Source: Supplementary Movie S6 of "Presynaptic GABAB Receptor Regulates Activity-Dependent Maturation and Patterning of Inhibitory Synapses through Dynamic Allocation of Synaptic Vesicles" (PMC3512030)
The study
The authors use two-photon imaging of developing axons of parvalbumin (PV) basket interneurons in mouse cortical slice cultures, with drugs and genetic manipulation, to ask what GABAB receptors and actin do at presynaptic sites.

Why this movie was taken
It combines loss of the receptor with a manipulation of actin regulation. The slice is from a GABAB1flx/flx::PV-ires-Cre mouse, so PV neurons lack GABAB receptors. The neuron was transfected at equivalent postnatal day 15 with synaptophysin-GFP, which marks synaptic vesicle clusters (puncta) in axons, and cofilin(S3D)-mCherry, a phospho-mimic of the actin-severing protein cofilin that favours actin polymerization. Imaging was at day 19. Single panel, greyscale; only the GFP signal is shown. Each frame is a maximum projection of a Z-stack, 1 min apart, with a printed clock from 0 to 59 min. No scale bar; acquisition was about 70 nm per pixel, but whether the movie was resized is not stated. A companion movie shows receptor-lacking neurons with mCherry alone.

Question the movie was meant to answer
How do the vesicle puncta behave over an hour in receptor-lacking axons that express cofilin(S3D)?

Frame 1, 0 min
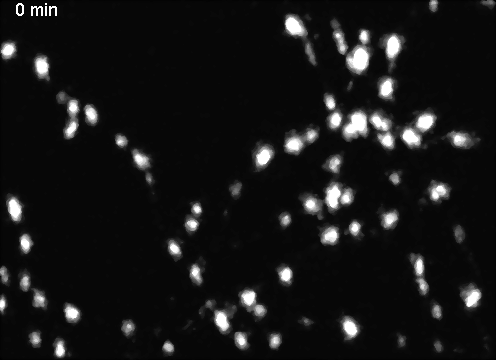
This basket cell's axon has packed its synaptic vesicles into many discrete clusters, and synaptophysin-GFP, a vesicle membrane protein, makes those clusters visible. Bright puncta sit in rows that trace otherwise nearly invisible branches, so most of the labelled vesicle protein is held at boutons rather than spread along the shaft. A denser group of large puncta may be boutons gathered around unlabelled cell bodies, the usual basket-cell target, but no postsynaptic marker confirms this.

In other developing inhibitory axons most boutons persist, while roughly a fifth appear, disappear and reappear at fixed places over hours, and mergers or splits are only occasional [PMC3693093]. Presynaptic GABAB receptors let the axon sense released GABA, and actin is thought to help move and confine vesicles. Here PV neurons lack the receptor, while cofilin(S3D), which mimics the inactive, phosphorylated form, should spare filaments from severing. The hour ahead tests how clusters behave when actin is biased toward polymerization without GABAB signalling.

Puncta already range from small and dim to large and bright, with some double-lobed and a few faint, elongated signals between them. The latter could be vesicles in transit or protein in the axon shaft; double shapes could be adjoining clusters or branches overlapping in the projection. One frame cannot show which clusters are stable.

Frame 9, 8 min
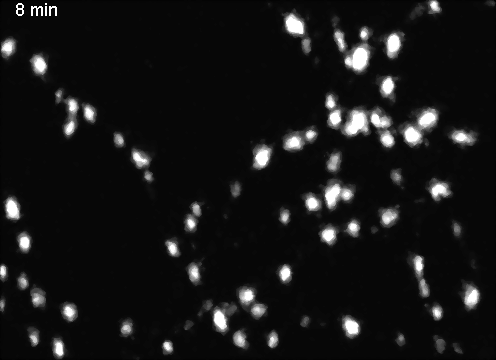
The axon is holding nearly all of its established vesicle clusters in place while a small, dim pool of vesicle protein shifts between them. Over these eight minutes almost every bright punctum keeps its position along the branch and its neighbours, and the double-lobed clusters change outline without clearly separating or fusing. Large boutons therefore seem to anchor their vesicles even without GABAB receptors.

The turnover lies in the faint material. A dim streak beside one central bouton lengthens by about 4 min and is gone a minute later. Another elongated signal, below a large bouton, is a compact spot at 8 min, and weak signals newly appear near the upper edge and beside a faint punctum low in the field. Such brief shapes fit small vesicle packets moving along the shaft, although focus changes could contribute for the dimmest. Filaments spared by cofilin(S3D) may help retain the large clusters, but this movie alone cannot separate that from ordinary bouton stability.

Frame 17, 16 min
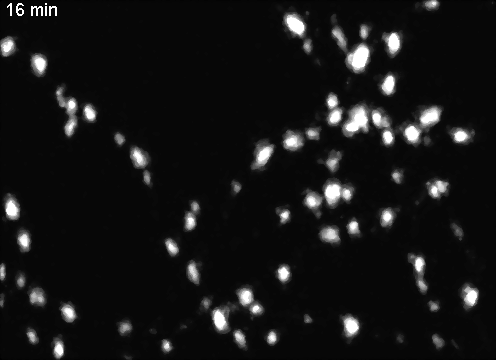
The axon still anchors its large vesicle clusters, while several apparent losses at smaller boutons come in a single minute and are probably not vesicle loss. The small punctum just below the vertical pair at lower right stays visible through 9 min, then drops to about a quarter of its brightness at 10 min. In that same minute a medium cluster at the right of the dense group dims and opens into two or three unequal lobes. Separate boutons are unlikely to empty together so abruptly, so a small change in imaged depth is the likelier cause. The lobes of the medium cluster then keep shifting but do not move apart, so its vesicles may be held in subclusters within one bouton.

Better evidence for moving vesicles lies along the shaft: a faint, beaded streak appears near the lower central boutons at 15 min and has mostly gone a minute later, as expected for small packets in transit. One large bouton extends a tail along its branch in several frames from 10 min onward, without visibly releasing a separate cluster. Cofilin(S3D) therefore does not freeze vesicle protein in place.

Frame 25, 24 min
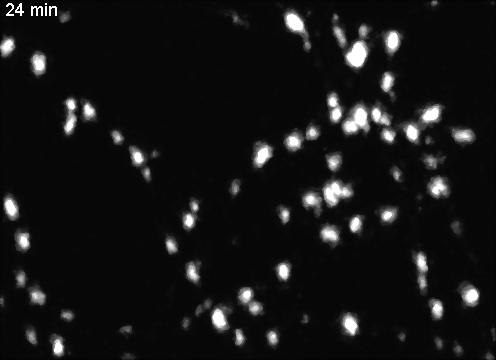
Most of the sudden gains and losses here are probably not vesicle dynamics: between 19 and 20 min, clusters on distant branches fade or vanish at the lower left and upper left just as others appear along the top, lower right and beside the dense group. Unconnected boutons are unlikely to change together within a minute, so a shift in imaged depth is likelier, ten minutes after the previous one. One newcomer is the punctum just below the vertical pair, dim since 10 min, which returns at full brightness and so was never lost. Another is a dim, irregular patch at the right of the dense group, absent until 19 min; it probably lay out of range before.

Slower, local changes are better evidence that vesicles are being redistributed. In the dense group, a large cluster becomes lobed and from about 18 min is bridged to its smaller neighbour, yet both peaks persist. To its upper left, two neighbouring boutons are linked by signal from about 18 to 21 min and are distinct again by 24 min, as if exchanging some vesicles, although projection overlap could mimic this. Both links span the depth shift, so it did not create them. The three-lobed cluster regains its signal and compactness, so it has not divided. Most large clusters stay anchored.

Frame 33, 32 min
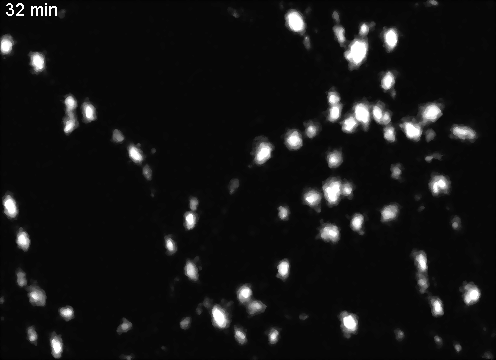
The axon continues to hold its large vesicle clusters, and the clearest local change is a gain at a weak one. A faint punctum just below and right of the paired boutons at the edge of the dense group roughly doubles in signal at 24 to 25 min and keeps it to 32 min. The rise comes between the abrupt, field-wide changes, so vesicles probably accumulate there, though nothing shows where they come from.

The dim, irregular patch below it is weaker evidence. It brightens and rounds up until about 29 min, then shrinks to a thin smear within one minute, at 30 min. In that minute a patch along the top edge also fades, while a lower-left cluster that had been dimming since 20 min recovers. Slow focal drift followed by a jump in depth explains all three better than vesicles leaving one bouton.

The two lobes of the large cluster at the top of the dense group are joined until about 28 min and show a clearer gap at 32 min, and the bridge between a large cluster and its small neighbour lower in the group weakens. Both members persist in each case, so boutons seem to rearrange protein without merging or dividing.

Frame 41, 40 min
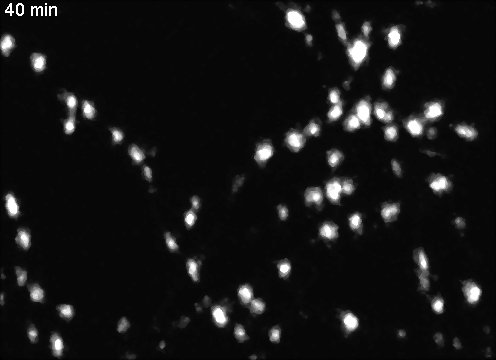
The axon still keeps its large vesicle clusters in place, and its dim sites change mainly in a repeating, field-wide rhythm. The irregular patch at the right of the dense group broadens and brightens from 33 to about 37 min, then collapses to a thin streak at 40 min. In the same minute a patch along the top edge fades and a small upper-left punctum, missing since 20 min, begins to return. This is the fourth such coordinated step at a ten-minute interval, so the patch probably holds vesicle protein near the edge of the imaged depth, and its swings do not report assembly or dispersal.

Vesicle protein also spans some gaps between boutons briefly. The elongated pair at lower right becomes one nearly continuous streak around 37 min, but two parts are discernible again by 40 min. Faint beads also appear intermittently along the shaft between the largest bouton above and the dense group, probably small packets in transit, though no single one can be followed. The weak punctum beside the paired boutons keeps its earlier gain. Without GABAB receptors and with cofilin(S3D), exchange continues, but I see no convincing loss, merger or division of a large cluster.

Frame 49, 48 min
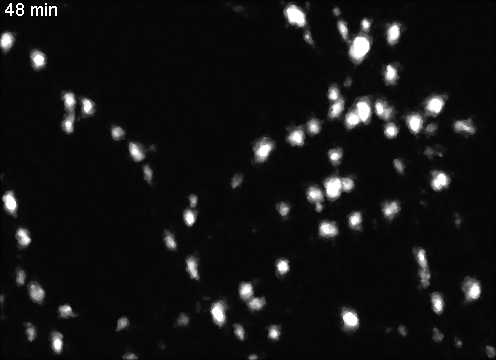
The axon keeps its large vesicle clusters anchored, but one of them is slowly giving up labelled protein. The bouton at the far right of the dense group loosens into two lobes around 44 to 47 min and is joined again at 48 min, so it has not divided. Its signal, close to its starting level until about half an hour, has fallen to about 70% relative to the rest of the field. Vesicles may be leaving it gradually, although slow drift in depth could contribute.

A short tail at the lower edge of the left-hand member of the trio, lower in the dense group, strengthens from 42 min and is a distinct bead just below the bouton at 48 min. Such a tail has come and gone here since the first minutes, so this is probably a recurring outpocket of vesicles or a small neighbouring site brightening, with no sign yet of a packet moving away.

Between the largest bouton above and the dense group, a faint bead at 40 min becomes a streak nearer the group at 41 min, and thin signal returns later, consistent with traffic along that shaft. The dim, irregular patch regains some signal, as in its earlier ten-minute cycles. Actin biased toward polymerization thus still permits small-scale exchange.

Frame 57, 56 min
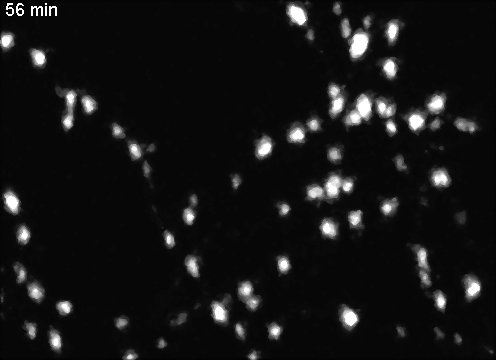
The axon still anchors its large vesicle clusters while a small packet of vesicle protein appears to travel along the left-hand branch. A tail forms below a small bouton by 51 min, becomes a separate bead at 52 min and lies slightly farther out at 53 min. By 54 to 55 min the signal is instead a thin streak and faint beads close to the next bouton. This is the best candidate for transport in the movie, probably a few vesicles leaving one bouton toward its neighbour, though one-minute sampling cannot prove that it is the same packet. In cultured neurons, vesicles freed from clusters move in short, actin-dependent bouts [PMC7578807].

The dim, irregular patch at the right of the dense group disappears between 49 and 50 min, leaving faint specks. This coincides with another ten-minute step, when the last of the top-edge patch also goes, so a depth change is likelier than emptying.

The bead below the left-hand trio member never moves away: it varies in distinctness and fades after 53 min to a faint trace. The trio's central bouton loosens into lobes that remain in contact. Faint streaks and beads occupy the shaft below the largest upper bouton until about 55 min. Cofilin(S3D) therefore remains compatible with exchange.

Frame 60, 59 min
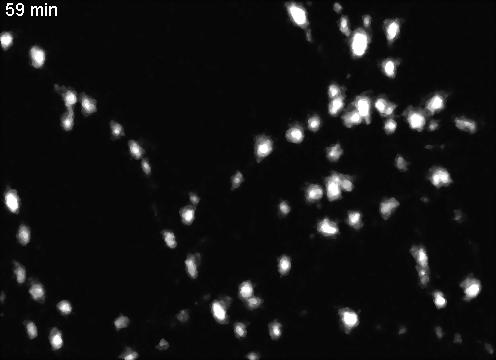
The axon ends the hour with its large vesicle clusters still anchored, while small amounts of vesicle protein keep shifting between and beside them. On the left-hand branch a faint bead sits midway between two boutons at 57 to 58 min and is a dimmer streak at 59 min, as if traffic continues there. A faint spot beside a bouton higher on this branch, which has come and gone at the same place since about 20 min, is present until 58 min and absent at 59 min; it is probably a weak site near the limit of detection.

The irregular patch at the right of the dense group shows only specks and, at 59 min, a thin streak. The trio's right-hand member looks dimmer and more joined to the central one at 59 min, but their spacing has not changed, so they are not merging. A faint speck still lies below the left-hand member. The far-right bouton has fallen to about two thirds of its starting signal relative to the field, yet remains in place.

Across the hour, receptor-lacking axons with cofilin(S3D) keep mostly stable large clusters and exchange small amounts of vesicle protein. Whether cofilin(S3D) causes that stability requires comparison with the mCherry-only companion.

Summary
A basket cell axon keeps synaptic vesicles in boutons and exchanges small amounts along its shaft; synaptophysin-GFP reports both. Throughout the hour, nearly all large clusters kept their place along the branch and relative to their neighbours. Their outlines loosened into lobes and recompacted, as in the far-right bouton of the dense group around 44 to 48 min, without convincing division or merger. Faint streaks and beads came and went within minutes, probably small vesicle packets in transit. The best example left a small bouton on the left-hand branch at 51 to 53 min, with signal near the next bouton at 54 to 55 min.

Much apparent turnover of weak clusters was not biological. Distant sites changed together at 10, 20, 30, 40 and 50 min, most strongly at 20 min, as expected if imaging depth was reset every ten minutes. The irregular patch right of the dense group appeared at 20 min, dropped at 30 and 40 min and vanished at 50 min, so it probably moved through the edge of the imaged depth. Actin biased toward polymerization may help hold large clusters, but nothing here shows actin itself.

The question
In these receptor-lacking axons expressing cofilin(S3D), vesicle puncta were mostly stable for an hour. Of 66 puncta detected near the start, about 89% still had a punctum at the same place 45 minutes later. Frames at 0, 16, 32, 48 and 59 min show the same large clusters in the same arrangement.

The movie answers the descriptive question fairly clearly for the position of large clusters, but poorly for dim ones, because depth steps mimic turnover. Most large clusters are also saturated in the display, so gradual losses inside them are partly hidden. The movie cannot show whether cofilin(S3D) causes the stability or offsets receptor loss. The same count in the mCherry-only companion gave about 81% of 32 puncta, in the expected direction, but that is one field each and the companion's tissue moved more. A firm answer needs several cells, with receptor-bearing axons included.

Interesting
One large bouton did lose protein. The far-right bouton of the dense group fell to about two thirds of its starting signal relative to the field, mostly after 30 min, while its bright neighbours persisted. Vesicles may be leaving it for other boutons; confidence is moderate, since slow depth drift could contribute. Tracking total intensity in full Z-stacks, with an axon fill, would test it.

Large boutons may remain internally mobile. The three-lobed bouton right of the dense group changes its lobes at 16, 32, 48 and 59 min without dividing, perhaps because vesicles shuffle between several release sites. Some of its changes, at 10 and 20 min, coincide with depth steps, so the meaning is a guess. Super-resolution imaging with an active-zone marker would help.

A small cluster beside a bright bouton strengthened. Just below and right of the paired boutons at the dense group's edge, a faint punctum is already present by 1 min, is weak at 19 to 23 min, roughly doubles at 24 to 25 min and persists at 59 min. The rise falls between depth steps, so it could be a weak or nascent synapse gaining vesicles; confidence is moderate. Later staining for gephyrin and an active-zone protein would test this.

